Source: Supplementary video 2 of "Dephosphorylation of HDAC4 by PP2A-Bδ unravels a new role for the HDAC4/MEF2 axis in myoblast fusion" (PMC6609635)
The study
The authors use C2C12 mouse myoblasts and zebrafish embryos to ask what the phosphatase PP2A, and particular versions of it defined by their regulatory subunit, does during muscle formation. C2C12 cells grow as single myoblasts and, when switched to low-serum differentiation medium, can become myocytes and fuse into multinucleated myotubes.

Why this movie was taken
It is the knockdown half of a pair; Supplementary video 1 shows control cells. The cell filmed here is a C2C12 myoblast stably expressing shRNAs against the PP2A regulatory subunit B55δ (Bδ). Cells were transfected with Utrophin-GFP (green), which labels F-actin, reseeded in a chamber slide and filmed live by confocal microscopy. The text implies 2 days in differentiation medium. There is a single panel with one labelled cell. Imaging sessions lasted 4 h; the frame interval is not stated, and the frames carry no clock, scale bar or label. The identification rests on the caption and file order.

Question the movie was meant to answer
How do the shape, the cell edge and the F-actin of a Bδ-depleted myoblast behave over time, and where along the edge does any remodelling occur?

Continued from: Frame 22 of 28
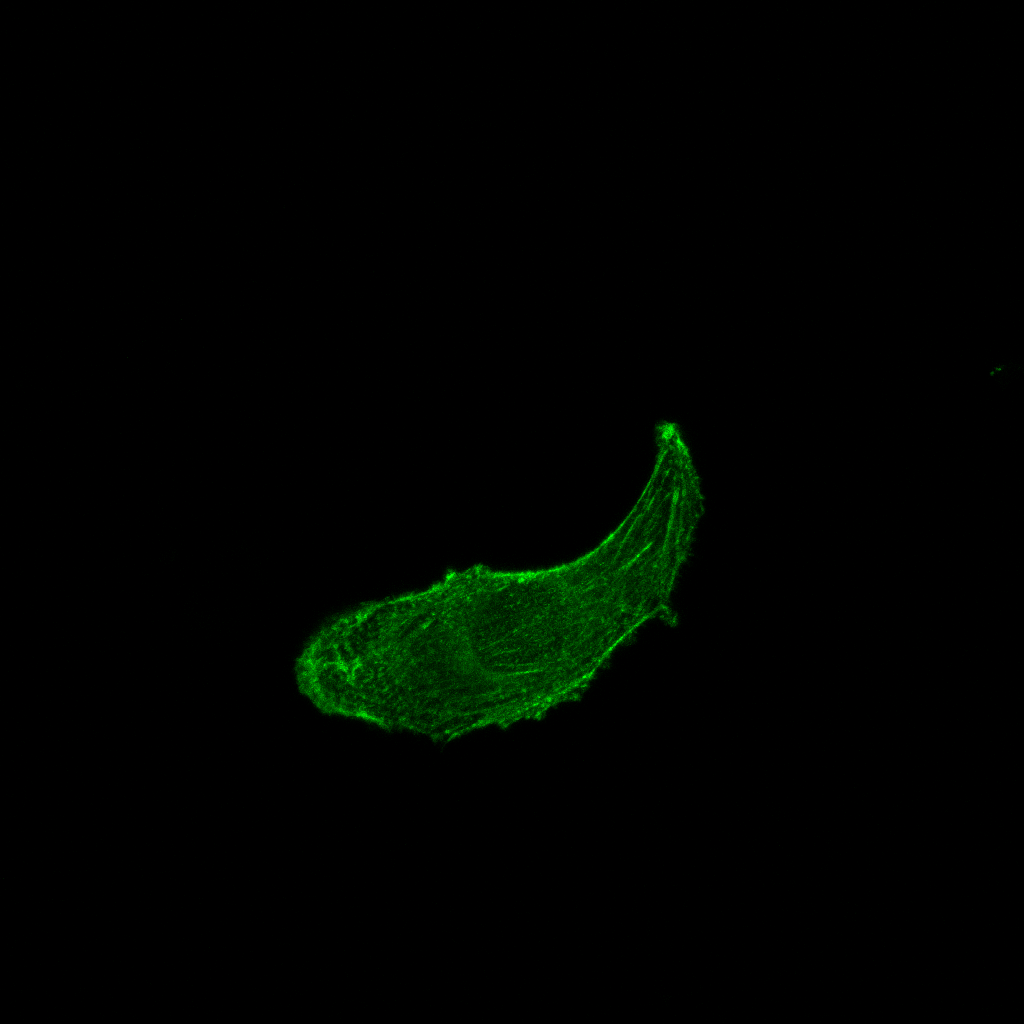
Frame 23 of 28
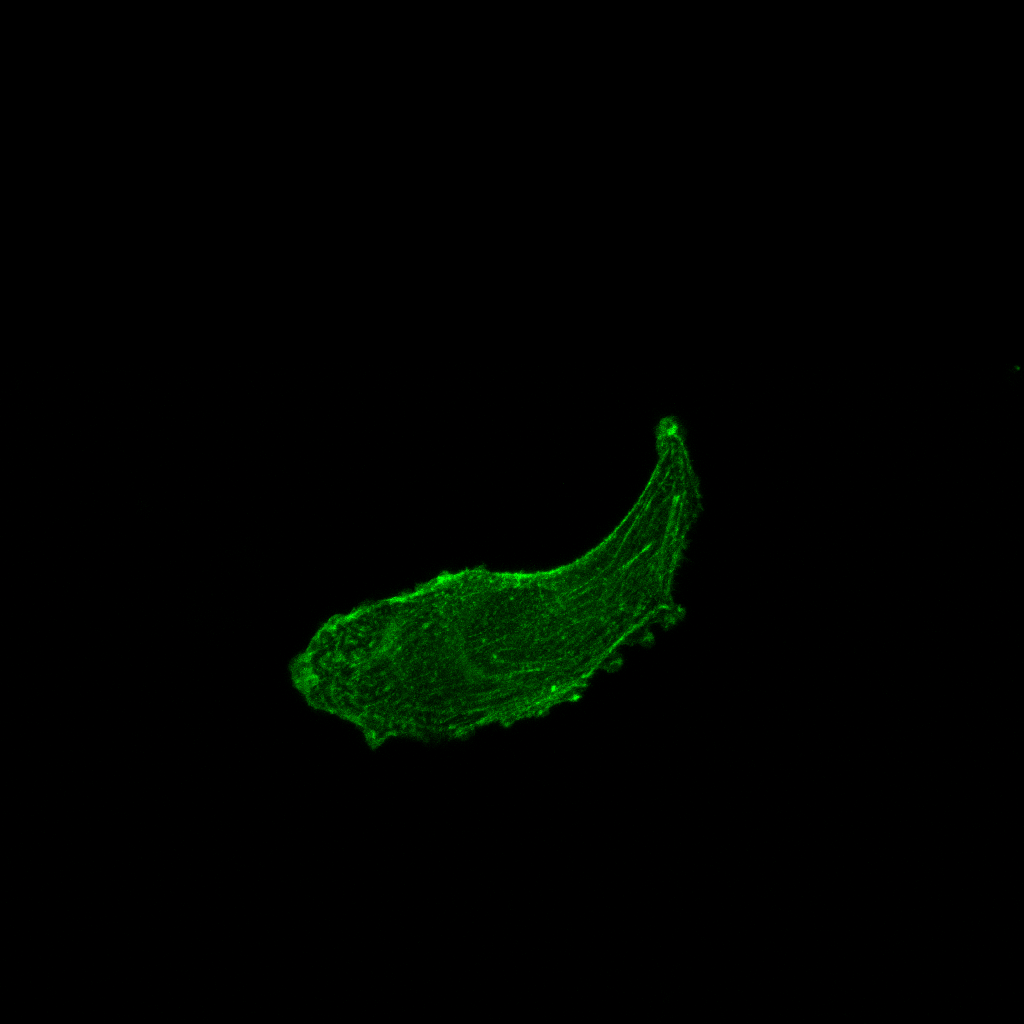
The myoblast spreads again in a single step, gaining about 3% in area, mostly through small protrusions around its edge and renewed advance of the broad end, while its bipolar shape holds. Along the lobe's side away from the process, several rounded knobs stand outside the straight F-actin cable, beside the earlier hooked knob. Their thin actin rims and dim interiors fit either blebs, where pressure lifts membrane off a contracted cortex that then re-forms, or small curled ruffles. The intact cable beneath them suggests that this margin is under tension, and makes a lone ruffle left stuck to the substrate a less complete explanation for the hooked knob.

At the broad end, the curled ridges disperse into a finer meshwork, so they were short-lived, and a small lobe pushes out at the tip. The old corner flattens behind a thin, dim margin while a sharp, actin-rich point forms nearer that tip, probably as anchorage shifts forward. The process tip rounds around a dense actin core with a dim side veil, suggesting renewed local protrusion while its converging bundles persist.

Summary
The Bδ-depleted myoblast keeps rebuilding its actin edge while its nuclear region stays nearly in place. Utrophin-GFP reports F-actin only; roles for Arp2/3, myosin and adhesions are inferred from other cells. Times are frame numbers because the interval is unstated.

At frame 1 the cell is oblong, with two thin processes at one end and a ragged fringe at the other. By frame 7 sheet-like cytoplasm has filled the gap between the processes, leaving one tapered extension. To frame 13 the broad end spreads over its shoulder and the lobe beside the process advances. The process shortens abruptly at frame 16, then thickens, and fibres converge on its tip by frame 19. Meanwhile the flank that first carried a dense, bulging actin band bows inward, by about 30% of the cell's starting width near the process, and is concave by frame 16. Spreading comes first: area grows by about a third to frame 13, then changes little until frame 22, while the fitted length rises by about 42% over the movie. This is spreading followed by curved, bipolar elongation, with little body migration. Frames 24–28 are blank, so the recording ends at frame 23.

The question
The movie answers partly. The shape changes from oblong to a curved, bipolar form and the edge never settles. Remodelling is greatest at the two ends: the broad end's rim cycles (frames 7–23), and the process fills in, withdraws and thickens again (frames 1–23). The flanks are not inert: one retreats (mainly frames 4–17) and then ruffles (frames 16–19), and the convex side forms knobs by frame 23. F-actin shifts between rims, meshwork and lengthwise bundles.

The control cell of Supplementary video 1 differs over its 14 complete frames: it is already a thin spindle with long lengthwise bundles, its area stays nearly constant, and one tail lengthens while the other draws back slightly. Its edge gains and losses balance, whereas in the depleted cell gains exceed losses about 2.6-fold in frames 3–11 and only 1.2-fold in frames 12–22. One cell per condition, with different starting shapes, cannot show which differences come from Bδ loss. No fusion or labelled partner was seen.

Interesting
1. The broad end gains most ground when its actin rim is loose and stalls when the rim is compact (correlation about −0.6 over frames 6–23, with exceptions such as frame 7). This could be a protrusion–contraction cycle driven by Arp2/3 and myosin II. I am fairly sure of the pattern, not of the mechanism or of which change leads. Kymographs with faster imaging, with CK-666 or blebbistatin, would test it.

2. Rounded knobs stand outside a straight actin cable on the convex side (frame 23). They could be blebs, implying cortical tension or weak membrane attachment, or curled ruffles. My confidence is low, and the control cell also carries small actin knobs along one tail. A membrane marker imaged every few seconds would show whether membrane leads actin, and lowering myosin activity should reduce blebs.

3. One flank bows inward while the opposite flank holds, and the process tip withdraws and then becomes a dense actin focus with converging bundles (frames 19–23). Tension between two anchored ends could explain both. My confidence is high for the movements, low for the cause. Paxillin or vinculin imaging with laser cutting of the flank cable, in control and Bδ-rescued cells, would test this and any dependence on Bδ.

